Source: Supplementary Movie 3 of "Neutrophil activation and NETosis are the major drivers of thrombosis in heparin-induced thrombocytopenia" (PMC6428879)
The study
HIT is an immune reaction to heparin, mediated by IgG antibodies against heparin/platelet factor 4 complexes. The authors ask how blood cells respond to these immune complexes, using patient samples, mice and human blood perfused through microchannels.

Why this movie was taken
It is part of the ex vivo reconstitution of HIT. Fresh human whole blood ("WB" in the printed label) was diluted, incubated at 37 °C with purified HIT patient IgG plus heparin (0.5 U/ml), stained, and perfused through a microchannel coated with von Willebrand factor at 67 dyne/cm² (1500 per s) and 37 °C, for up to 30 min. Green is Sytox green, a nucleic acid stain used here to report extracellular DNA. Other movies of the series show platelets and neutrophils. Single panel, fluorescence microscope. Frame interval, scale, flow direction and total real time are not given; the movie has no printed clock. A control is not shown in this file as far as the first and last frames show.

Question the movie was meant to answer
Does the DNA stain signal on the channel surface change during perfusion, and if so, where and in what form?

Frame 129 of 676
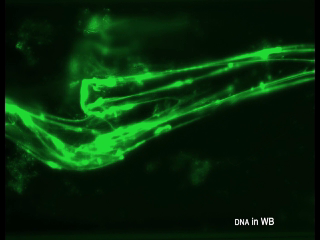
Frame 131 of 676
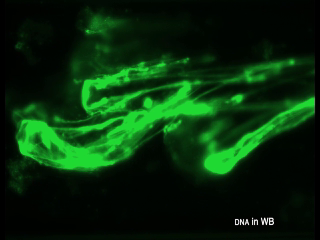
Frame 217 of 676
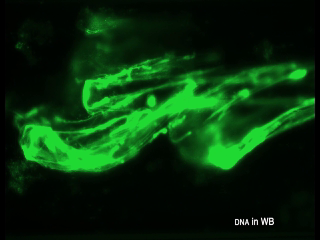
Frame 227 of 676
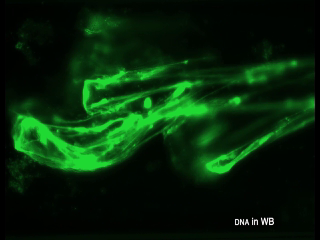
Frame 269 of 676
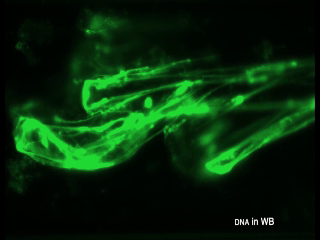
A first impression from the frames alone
A string-and-ball DNA object seems to arrive as one unit and stop: compact body downstream, long thin tail upstream. At 155 a smeared band lies beside the knot while new fibres show near the hazy bridge. At 174 a sharply bounded teardrop hangs downstream, and a fine tail runs back toward those same new fibres. One travelling object with a condensed body and a drawn-out tail could explain both additions. This would be a captured, partly unravelled nucleus or NET whose tail snagged first and whose body was then pulled taut. Alternatively, flow may be spinning chromatin out of the body.

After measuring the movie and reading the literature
DNA clump snagged by its tail, then stretched
In one event in one movie of blood perfused to mimic an immune reaction to heparin, a clump of DNA appeared just after fine DNA threads in line with it and then slid downstream ever more slowly, as if held by those threads.

The test that would join tail to body is only weakly passed, so it comes first. A connected-path test finds a faint link at frames 157 and 159, just after arrival, and none better than background from 161; the break lies where the tail crosses an older strand. By eye, two fine strands converge on the rear of the body at 157. Everything below rests on one event in one movie.

The sequence itself is clear. To frame 151 nothing new lies on the path. At 153 a thin streak appears near the hazy bridge; at 155 a broad smear lies beside the older knot; at 157 there is a sharp teardrop downstream. Threads came into view before the body. The knot hardly moves, and frame 155 is neither a cut nor a blend.

The body does not stop; it creeps. Its leading edge slows from 6.7 to 0.06 px per frame, while the anchor-to-body distance grows from 84 px at 157 to 113 px at 217. A logarithm of time fits the early part better than one exponential. A soft tether under steady drag could do this, but so could slack or slippage; the mechanism is untested.

Whether the body feeds the tail is undecided. Its area falls early, which could be feeding, but it is also sharpening and shortening; from 169 it is flat while the object lengthens. Half its pixels are saturated.

Its origin is open. The focused clot upstream loses far too little signal to supply it, which favours arrival from the blood, but a piece hanging out of focus would leave no loss. The lower right bundle shifts at the same moment, so a flow pulse may be involved. By a scale read from Supplementary Fig. 3a the body is about 40 by 17 um, more like a NET clump or several cells than one nucleus; no cell marker shows this field.

The movie is cut out of order: the clip after 225, without the body, was probably filmed earlier, so the body's fate is unknown. Its last field is also the start of Movie 4, labelled KKO in Supplementary Fig. 3a.

The event did not recur in the two other DNA movies opened, and two other additions here have no new tail. The source paper shows still images and area coverage. Snagging and stretching of circulating chromatin on microposts is published (PMC6242863). What remains new is the live order and slowing of one such capture on a DNA clot.

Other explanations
1. Body already on the net and merely coming into focus in place: about 0.07. Against: smear, then about 30 px of travel while the knot stays sharp and still. Out of focus and then released: about 0.35, listed under origin.
2. Tail and body arrived independently: about 0.2. For: path test fails from 161 on; near-zero signal at the crossing. Against: shared line and timing; two strands converge on the rear of the body at 157; weak link at 157 and 159.
3. Flow spins chromatin out of the body: about 0.2 as a contributor. For: tail lengthens; body area falls 157 to 140; a downstream part of the fibres grows from 38 to 109 grey levels over 157-201. Against: area is flat within a few per cent from 169 while the anchor-to-body length grows 17 px by 225; the early fall goes with shortening and sharpening. Saturation prevents a decision.
4. Splice or frame blending: under 0.03.
5. Net drift or flow surge: explains the 215-225 jump, when bundle and knot also move; not the early creep, though a pulse at 155 is possible.

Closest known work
Nearest, opened in passages: PMC6242863. Circulating chromatin fibres, most several hundred um long, snag on microposts; ends travel with the flow and stretch the fibre. Same: mechanical capture and flow stretching of neutrophil chromatin from blood. Left as new: the live order threads-then-body on an existing DNA clot, and the slowing curve, in one event.
PMC7367192 (opened in passages): shear-dependent DNA-vWF conglomerates moving in microchannels; no string-and-ball NET.
PMC9800590 (opened in passages): NET and DNA networks slow blood flow; DNA stretching discussed; no single capture event.
PMC9441824 (opened in passages): same vWF microchannel assay with VITT IgG; area coverage only in the passages read.
PMC4928115 (abstract only): load-bearing membrane tethers behind rolling neutrophils, 2-30 um; different material.
PMC12377632 (abstract only): flow stretching of tethered single lambda DNA.

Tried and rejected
Tail continuity by connected path: weak at 157 and 159, failed from 161.
Loss of the body at 227 as detachment: rejected. 227-269 resemble 131 (r 0.91, 0.94) more than 225 resembles 227 (0.78), so that clip was probably filmed before 131; 129 matches 1 at 0.99. File order is not time order across cuts.
Arrival detector (largest sudden bright component): found 155. 11-17: a body joins a strand and later sits about 10 px downstream, no new tail. 337: a hazy patch. 219 (bundle movement) and weaker hits were not followed as arrivals. Movie 5 hits at 66 and 142 are jumps between scenes or exposures; 173 and others were not checked frame by frame. Movie 4 gave none.
Neutrophil-channel match: impossible, different fields.
Body-to-tail DNA mass balance: defeated by saturation.

